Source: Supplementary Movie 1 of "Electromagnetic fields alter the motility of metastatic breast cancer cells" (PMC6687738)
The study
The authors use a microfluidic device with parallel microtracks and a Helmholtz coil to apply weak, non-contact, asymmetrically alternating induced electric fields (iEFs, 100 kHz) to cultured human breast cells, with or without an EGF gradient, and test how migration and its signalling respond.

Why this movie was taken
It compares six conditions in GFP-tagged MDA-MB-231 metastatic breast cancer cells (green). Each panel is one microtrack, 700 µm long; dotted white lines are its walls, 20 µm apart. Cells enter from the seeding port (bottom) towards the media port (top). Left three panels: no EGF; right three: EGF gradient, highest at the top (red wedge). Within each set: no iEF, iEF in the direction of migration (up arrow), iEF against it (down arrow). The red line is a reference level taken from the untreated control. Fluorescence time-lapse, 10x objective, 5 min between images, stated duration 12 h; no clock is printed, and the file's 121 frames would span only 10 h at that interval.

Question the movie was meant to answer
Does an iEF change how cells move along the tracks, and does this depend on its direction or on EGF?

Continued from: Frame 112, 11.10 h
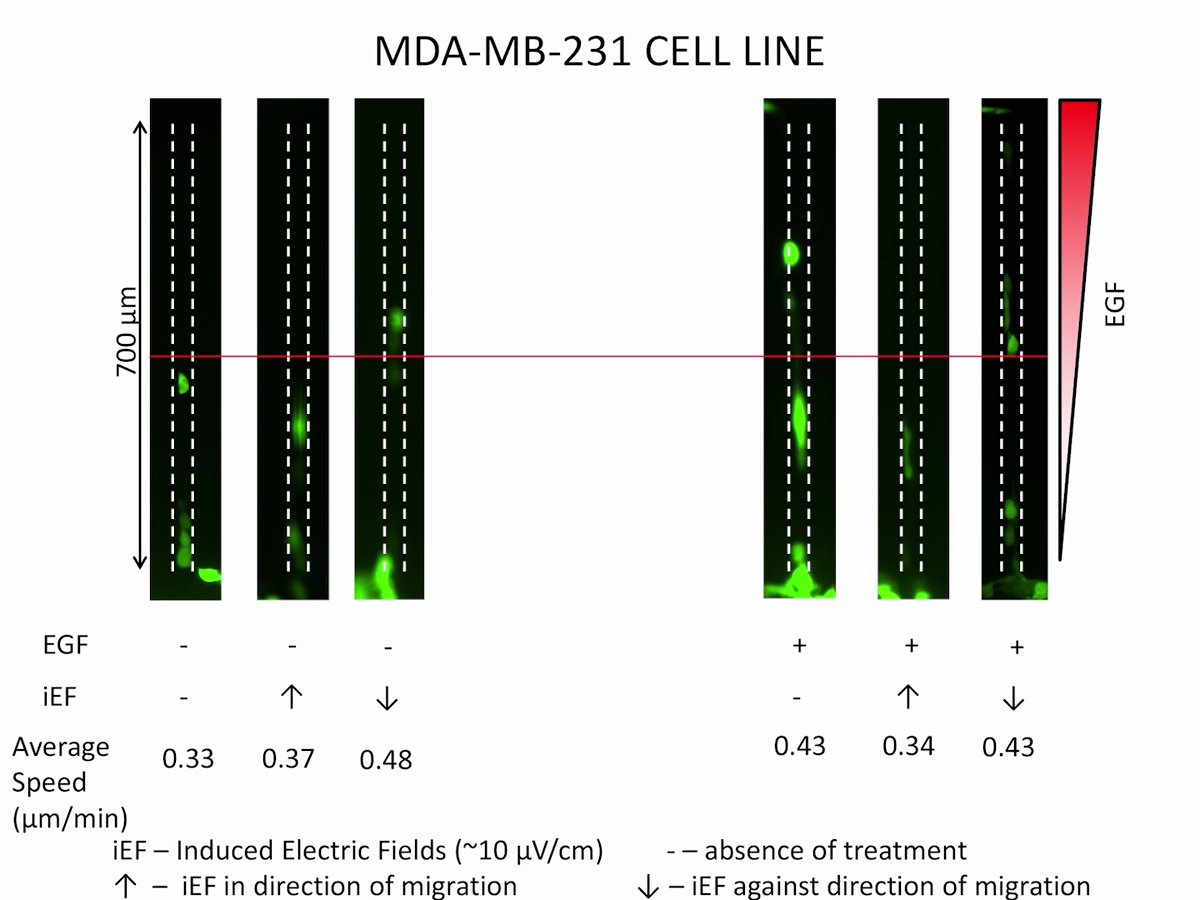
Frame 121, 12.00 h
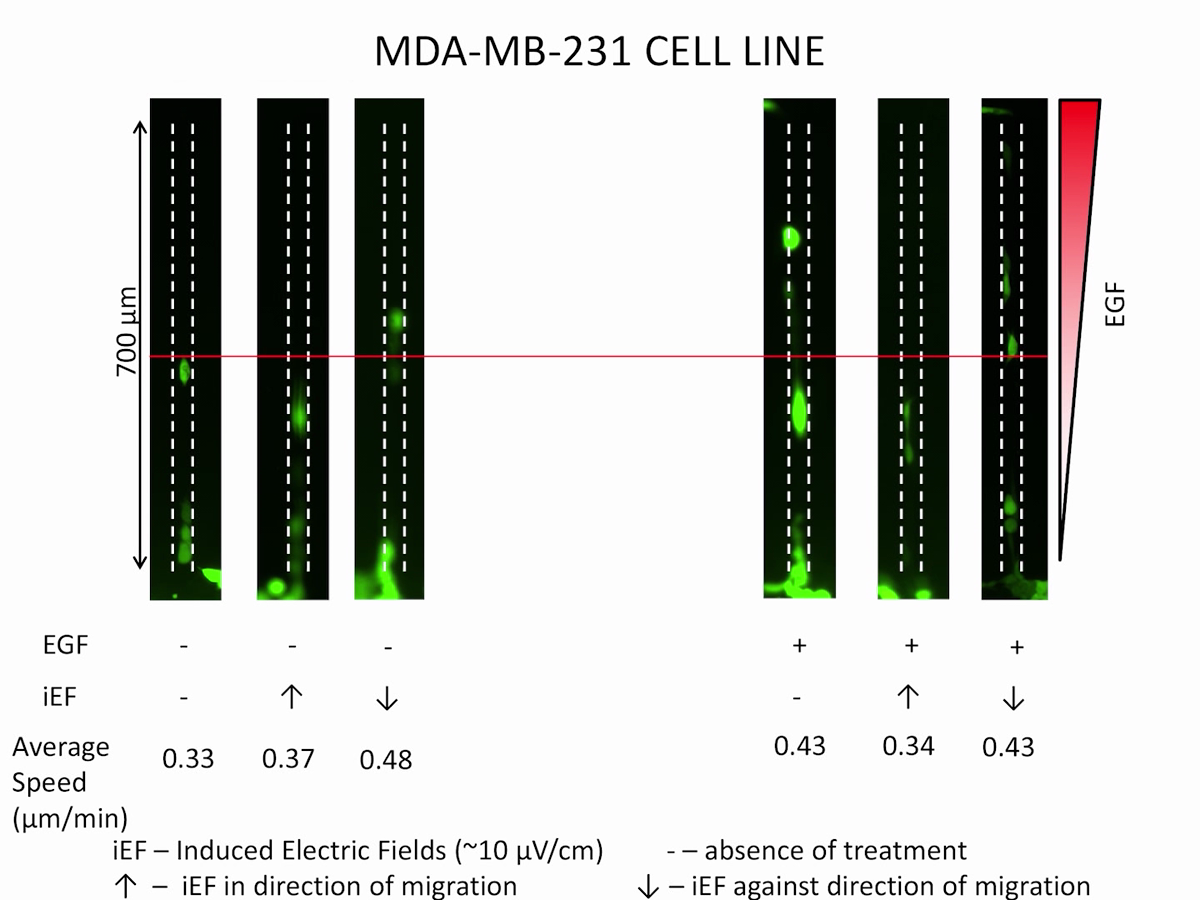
The film ends with cells advancing at ordinary crawling speeds. The untreated leader gains about 20 µm, placing its front just below the reference line. The upper EGF-alone cell gains about 25 µm; summed over the film, it has climbed farther, beyond its head start, so EGF may have helped, but this compares only two cells. Below it, the front follower pulls its rear up about 45 µm with little front advance, consistent with myosin contraction, while a cell at the mouth extends a process about 40 µm.

With EGF and the upward field, the thin cell's front gains about 40 µm and its rear about 25 µm, so its ascent holds; it ends as two thicker ends joined by a thin middle. With EGF and the opposing field, the dim spindle moves about 40 µm further from the stalled cell it overtook, so this field direction permits both outcomes in one track.

Without EGF, the upward-field leader gains about 15–20 µm; the opposing-field lobe stays motionless. That track's lead came largely from one burst that ended in rupture, so these few cells cannot establish a directional iEF effect.

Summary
MDA-MB-231 cells crawl up confining tracks by extending a front, holding it and pulling up the rear, probably through actin assembly, adhesion and myosin contraction; GFP shows only the shape changes. During the first 2 h, most spread and entered. From 2 to 7 h they moved in bursts, and followers often stalled.

The untreated leader climbed about 280 µm over the film, and the upward-field leader without EGF about 200 µm. Under the opposing field without EGF, a bright cell and the lobe ahead of it climbed slowly until 7.3 h, then ran at up to 2.5–3.5 µm/min. At about 9.4 h the bright cell burst, releasing its GFP along the track, and the lobe stopped.

With EGF alone, the upper cell climbed steadily by about 370 µm, while its followers lagged. With EGF and the upward field, a thin cell repeatedly lost its advances until 8.0 h, then climbed over 200 µm without withdrawing. With EGF and the opposing field, the cell at the reference line barely moved, while a dim spindle climbed about 270 µm after 6.5 h and overtook it.

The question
The movie answers this only partly. Cells advance without an iEF and under both directions, so neither direction is required for migration or blocks it. Without EGF, the opposing-field pair leads at 9.30 h, but mainly through one burst that ended in rupture; by 12.00 h the untreated leader has out-climbed the upward-field leader. With EGF, the upward-field cell lags until 8.0 h, then climbs faster than the EGF-alone cell; opposing-field cells range from stalled to as fast as the EGF-alone cell.

The printed averages suggest an opposing-field gain without EGF (0.48 versus 0.33 µm/min) and an upward-field loss with EGF (0.34 versus 0.43). One track each, unequal starts, an uncertain 10 or 12 h duration, and wall spacing that disagrees with the length arrow prevent confirmation here.

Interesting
1. The opposing-field cell without EGF accelerates, then ruptures (8.00–9.40 h). GFP spreads about 150–200 µm both ways within one interval and fades, so lysis is well supported. The lobe ahead keeps its GFP, so it is probably a separate sealed body that was pushed or attached. Whether the run was low-adhesion migration or drift of a failing cell is uncertain; the two-way spread argues against strong upward flow. Tracer beads, a membrane label and a death dye would separate these.

2. With EGF and the opposing field, the dim spindle leaves a lower cell by 6.5 h, reaches the stalled reference-line cell at about 8.5 h, slides along the opposite wall and clears it by 11.1 h. Neighbours need not block a track, and one field and gradient can hold a fast and a stalled cell side by side. Confidence is high because the path is continuous; why the two differ is unknown. Two-colour mixing with adhesion markers would test it.

3. With EGF and the upward field, the thin cell extends and withdraws repeatedly, then switches at 8.0 h to sustained ascent at about 1 µm/min. Protrusion may be intact throughout while front adhesion at first fails. The switch is clear, but the mechanism and any link to the field are guesses. Imaging paxillin and F-actin while switching the field, across many cells, would test both.

